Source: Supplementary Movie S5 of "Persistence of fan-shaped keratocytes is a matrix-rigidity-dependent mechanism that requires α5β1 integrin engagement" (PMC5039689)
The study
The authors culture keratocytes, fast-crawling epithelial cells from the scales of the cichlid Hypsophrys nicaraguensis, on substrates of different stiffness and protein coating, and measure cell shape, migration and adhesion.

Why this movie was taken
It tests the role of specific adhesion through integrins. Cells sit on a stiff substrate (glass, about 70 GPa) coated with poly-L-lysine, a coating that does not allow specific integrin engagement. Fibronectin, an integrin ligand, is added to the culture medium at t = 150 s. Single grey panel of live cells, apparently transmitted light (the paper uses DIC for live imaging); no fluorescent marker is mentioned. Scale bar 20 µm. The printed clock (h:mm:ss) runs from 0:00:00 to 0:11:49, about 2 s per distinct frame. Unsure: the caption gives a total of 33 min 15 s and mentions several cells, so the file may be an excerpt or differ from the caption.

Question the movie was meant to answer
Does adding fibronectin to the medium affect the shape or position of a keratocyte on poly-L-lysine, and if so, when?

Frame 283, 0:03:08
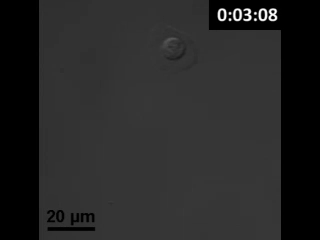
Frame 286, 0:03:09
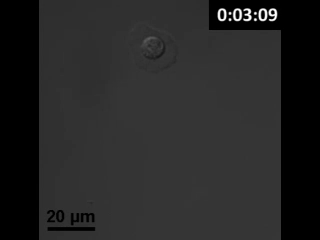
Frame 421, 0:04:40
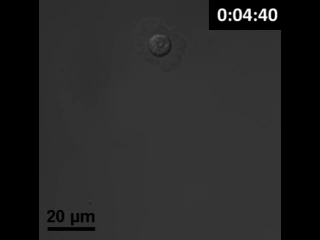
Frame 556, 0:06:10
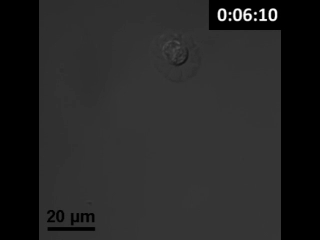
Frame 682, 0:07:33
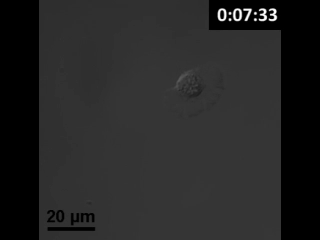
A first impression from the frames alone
A first polarisation is abandoned and a second succeeds in another direction. At about 5:00-5:25 the keratocyte stretches across its path, draws its trailing skirt in and speeds up to near 7 µm per minute. It then slows, rounds up again by 6:10 and heads roughly 50° away before making a lasting fan. An attempt that fails and is retried suggests a threshold: rear withdrawal may begin before adhesion is strong enough to hold a polar state. It would fit ligand building up gradually on the glass, but spontaneous fluctuation of an unpolarised cell would look the same.

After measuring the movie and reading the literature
A crawling cell's false start before it polarises
One round fish skin cell lurched sideways at about five minutes, became round again and then crawled off in another direction; it had made a similar but weaker move before the adhesive protein was due, so the protein need not be the cause.

What causes this false start cannot be tested with these files: there is no mock control, dose series or labelled fibronectin beside the cell. What follows describes one cell.

A keratocyte on poly-L-lysine is expected to stay round until fibronectin gives its integrins a hold. The first reader saw this cell try to polarise at about 5:00, fail, and succeed later in another direction.

The lurch is in the pixels. After a quiet spell at 2.4-4.0 µm/min the body moves at 9.0 µm/min from 4:55 to 5:25, slows to 4.3, then reaches 12.8 after 6:12. The cell stretches across its path to 1.21-1.26 and is round by 6:07, although a stricter outline does not show the rounding. But it is not a full polarisation. The trailing skirt shrinks by 1-2 µm, against about 6 µm later, and at 5:23 the lamella is longer behind than in front. The heading does change by 50-60°, as part of a long clockwise turn.

Before fibronectin was due at 2:30, the same cell made one comparable excursion, at 0:15-1:25: about 6 µm/min, stretched 1.33 across its path, a skirt dip of about 2 µm, then slow and round. So such a move does not need added fibronectin. The match is imperfect: the early excursion is slower, has a smaller offset (1.0-1.7 against 2.9 µm) and no large turn, and had begun before filming. I favour fluctuation of an unpolarised cell at about 0.65; a threshold stays possible at about 0.2.

The files appear mislabelled. The file named S6 is the field of Fig. 4G and fits the S5 caption; the main file fits neither caption, so its treatment is inferred. In that three-cell movie, by eye, 2 of 3 cells lose a fan and remake it; the third stays round until about 16 min. Both reversals come after fibronectin, which counts against my reading, but few earlier frames were viewed. My outlines there failed.

The paper reports onset and rising aspect ratio, not failed attempts; Fig. 4H has no single-cell traces. Fig. 5 and Fig. S3c were also viewed. The nearest paper opened, PMC3086868, already shows round keratocytes with variable edges at low adhesion. Two papers on motility initiation could not be opened. What is left as new is a description of false starts in a few cells, of modest interest.

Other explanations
1. Adhesion threshold: rising fibronectin lets the rear withdraw before adhesion can hold polarity. Untested. For: timing on the rising part of Fig. S3c; speed rises overall from 4:00; 2 of 3 cells in the captioned movie lose and remake a fan, both after the addition. Against: one similar excursion before the addition; the bottom cell loses its fan at 12-14 min, when more ligand is expected; no dose, mock or label. Probability about 0.2.

2. Disturbance from the addition (brightness, focus and image shift at 2:45-3:10; checks and movie sheets). For: it fits a pipetting step. Against: the event is about 2 min later, with 2.4-2.8 µm/min in between. Probability about 0.05.

3. Tracking or segmentation artefact. For: the stricter outline of a check does not reproduce the re-rounding at 6:11. Against: stable debris, kymographs in which body and edge move together, agreement of two thresholds in a check, visible by eye. Probability about 0.03.

Remaining 0.07: other causes, such as a patchy coating.

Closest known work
Nearest opened: PMC3086868. Same: keratocytes on low adhesion are round with highly variable protrusion and retraction, and shape follows adhesion at once. Differs: migrating cells on patterned adhesion; no failed and repeated polarisations in the passages read.

PMC5039689 (source, opened): same treatment; reports onset and aspect ratio, not reversals.

PMC5705165 (opened): model and review of keratocytes going from stationary to moving and turning; cites experiments in which lower adhesion or higher contractility favours initiation, with stick-slip adhesion.

PMC5206284 (opened): bistable round and polar states; cites 45% of stationary cells starting spontaneously.

PMC4413303 and PMC2064654 (keratocyte motility initiation): could not be opened; they may already describe failed attempts.

Left as new: only the description of a false start in one cell, and by eye in 2 of 3 others, after fibronectin on poly-L-lysine.

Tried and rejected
Gradient-threshold outline: leaked along compression terraces, giving false aspect ratios of 1.5 at about 1:50. Radial edge search: usable to about 7:10, then loses the faint lamella. Thresholded-blob body tracking: jumpy. A first debris tracker locked onto the scale-bar text and was replaced. Automatic outlines in the three-cell movie failed, so those events are by eye; body tracks there give coarse onset only. S7: cells a few pixels wide. S1: already polarised. S2-S4: static cross-sections by caption, not opened. No further test of cause could be run with these files.

